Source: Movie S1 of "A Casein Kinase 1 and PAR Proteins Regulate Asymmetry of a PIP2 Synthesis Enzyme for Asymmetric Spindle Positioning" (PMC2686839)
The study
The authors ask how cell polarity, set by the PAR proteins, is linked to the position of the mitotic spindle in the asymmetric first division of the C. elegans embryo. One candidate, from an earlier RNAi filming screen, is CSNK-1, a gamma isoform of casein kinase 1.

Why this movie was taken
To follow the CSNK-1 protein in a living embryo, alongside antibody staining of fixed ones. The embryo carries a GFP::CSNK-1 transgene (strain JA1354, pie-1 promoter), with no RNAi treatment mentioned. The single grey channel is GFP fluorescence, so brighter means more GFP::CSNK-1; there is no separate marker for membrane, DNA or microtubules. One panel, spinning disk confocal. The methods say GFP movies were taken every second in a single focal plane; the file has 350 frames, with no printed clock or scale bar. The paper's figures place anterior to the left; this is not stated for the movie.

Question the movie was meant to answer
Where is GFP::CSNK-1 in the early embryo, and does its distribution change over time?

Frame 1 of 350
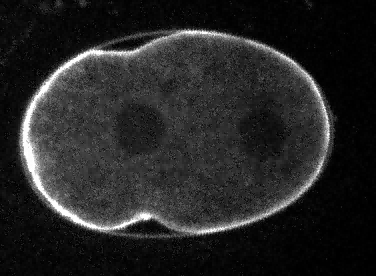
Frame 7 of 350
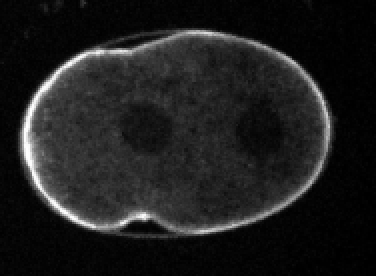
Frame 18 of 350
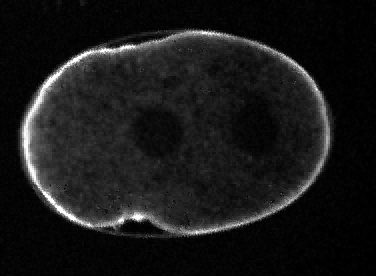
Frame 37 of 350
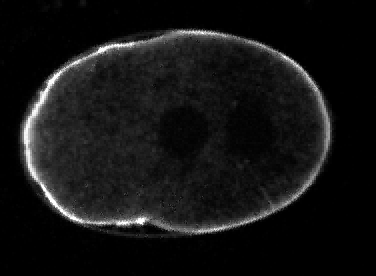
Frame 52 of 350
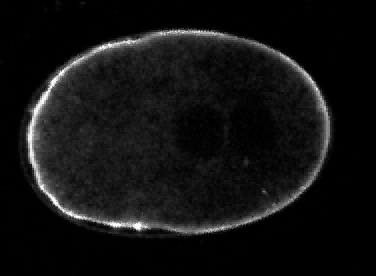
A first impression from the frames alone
Cortical GFP::CSNK-1 is polarised, with a high-anterior domain present by pseudocleavage. Seen: GFP::CSNK-1 lines the whole cell but is brighter around the anterior half. Earlier measurement gave about 1.4 to 1.7-fold in frames 1-76 and about 1.4-fold at frame 141, with the anterior near the display ceiling. The bright domain ends near the pseudocleavage furrow. Known: anterior PARs and actomyosin flow segregate to this side. Inference: a membrane-linked kinase, which could have been uniform, carries graded polarity information and so could link PARs to spindle forces. Unlike an exclusive PAR domain, the pattern is graded, leaving kinase on the posterior cortex. Anterior membrane folding could inflate it.

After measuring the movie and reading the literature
Kinase glows brighter at embryo's front, then evens
In one filmed worm embryo, a fluorescently tagged kinase lines the whole cell edge but is about 1.6 times brighter at the presumed front early on and nearly even by the end; the source paper already reports the front enrichment, and whether it means more kinase or just more folded membrane cannot be told from this movie.

What cannot be decided here comes first. To say that a kinase is concentrated at one end of a cell, its signal must be compared with the membrane it sits on. This movie has no membrane marker, there is no second movie, and neither PAR loss nor myosin inhibition was filmed. One embryo is measured.

In that embryo the signal is clearly uneven. The presumed anterior third of the edge is 1.56 to 1.70 times the posterior third in all 16 blocks of frames 1-76, 1.36 to 1.58 in all 14 blocks of frames 77-150, and 1.02 to 1.19 in the last 20 blocks. Early on, the bright region ends in a step at about the pseudocleavage furrow, with plentiful kinase behind it; later it is a shallower slope. Saturation hides part of the early excess, and adding back plausible black levels leaves both the excess and the decay. The first reader's observation holds, and the later decay adds to it.

The cause is open. One-cell embryos sweep actin-rich membrane protrusions to the anterior while polarising. A later study found CSNK-1 in these protrusions together with general membrane markers, explained its local brightness by membrane shape, and saw the protrusions largely vanish afterwards. Blobs and projections on the anterior edge here and the patchy anterior in the paper's Figure 3E agree. Other measurements do not favour it: early on even the dimmest anterior positions are raised, the anterior edge is not lastingly wider, and the anterior cytoplasm is brighter too. Fixed uneven lighting is unlikely, because late in the film the edge is nearly even while the cytoplasm remains uneven, but a focus change is not excluded. I give topology as main cause about 60%, true concentration about 25%.

Nothing here is new. The source paper reports anterior cortical enrichment in 4 of 4 wild-type embryos, 1 of 5 after par-2 RNAi and 0 of 6 after par-3 RNAi, says it is not seen after fixation, and draws CSNK-1 as a graded, anterior-high link between PARs and PPK-1. Loss of csnk-1 does alter PPK-1 asymmetry, which supports a role for the kinase but not for its uneven distribution. The reader's inference is the paper's model, and the reader's caution about folded membrane is the published criticism. What remains is one embryo's time course.

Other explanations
1. More CSNK-1 per unit anterior membrane. For: whole rim raised early, no clear widening; anterior cytoplasm also brighter; par-2/par-3 dependence, equally expected from topology. Against: absent in fixed embryos (text); near-even by the end; published topology data on CSNK-1 foci. About 25% as main cause.
2. Uneven illumination, focus or display processing. For: cytoplasm brighter on the same side; saturation and black clipping. Against: the field is fixed, yet late in the film the rim ratio is about 1.05 while the cytoplasm ratio stays about 1.5-1.7, so one fixed shading cannot give both; a step lies at the furrow. A change of focus with time cannot be excluded. Anterior signal falls more (1477 to 581) than posterior (951 to 551), so faster anterior loss by bleaching could contribute to the decay, not the early excess. About 10%.
3. Early endosomes just under the anterior cortex (PMC1876258, abstract only). About 5%. Doubled membrane in the furrow cannot explain the polar bins, which are highest (1.72 at the pole).

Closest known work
PMC2686839 (source, opened): the same protein, strain, stage and conclusion, with par-2 and par-3 tests and a graded model. It scores embryos at one stage; the only addition here is a per-frame ratio and its decay in one embryo.
PMC6679585 (opened): cites the source, places CSNK-1, RHO-1 and CDC-42 in anterior structures shared with general membrane markers, identifies them as filopodia, and says local enrichment is fully explained by topology. Its statement that only CDC-42 was clearly polarised in cross-section names PIP2 and RHO-1 as the contrast; I could not open its Fig. S4 and do not know whether CSNK-1 was measured there.
PMC5563072 (opened by keyword only): anterior aPKC assemblies; no CSNK-1 passage found.
PMC1876258 (not opened; abstract): actomyosin-dependent anterior early endosomes.
PMC10166522 (not opened; abstract): CSNK-1 in oxidative stress.

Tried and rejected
First trace: wrong centre, ratios near 2 discarded. Second trace: left the membrane at the furrow before about frame 32; used only as a check. Third follows the furrow and is relied on. An 'upper' cytoplasm patch lay too near the anterior cortex and is not used. Edge width as a test of folding came out inconclusive: slightly wider anteriorly at frame 1, not afterwards. 'No repeated frames' was wrong and is corrected. Eight searches found no CSNK-1 perimeter measurement normalised to a membrane marker.

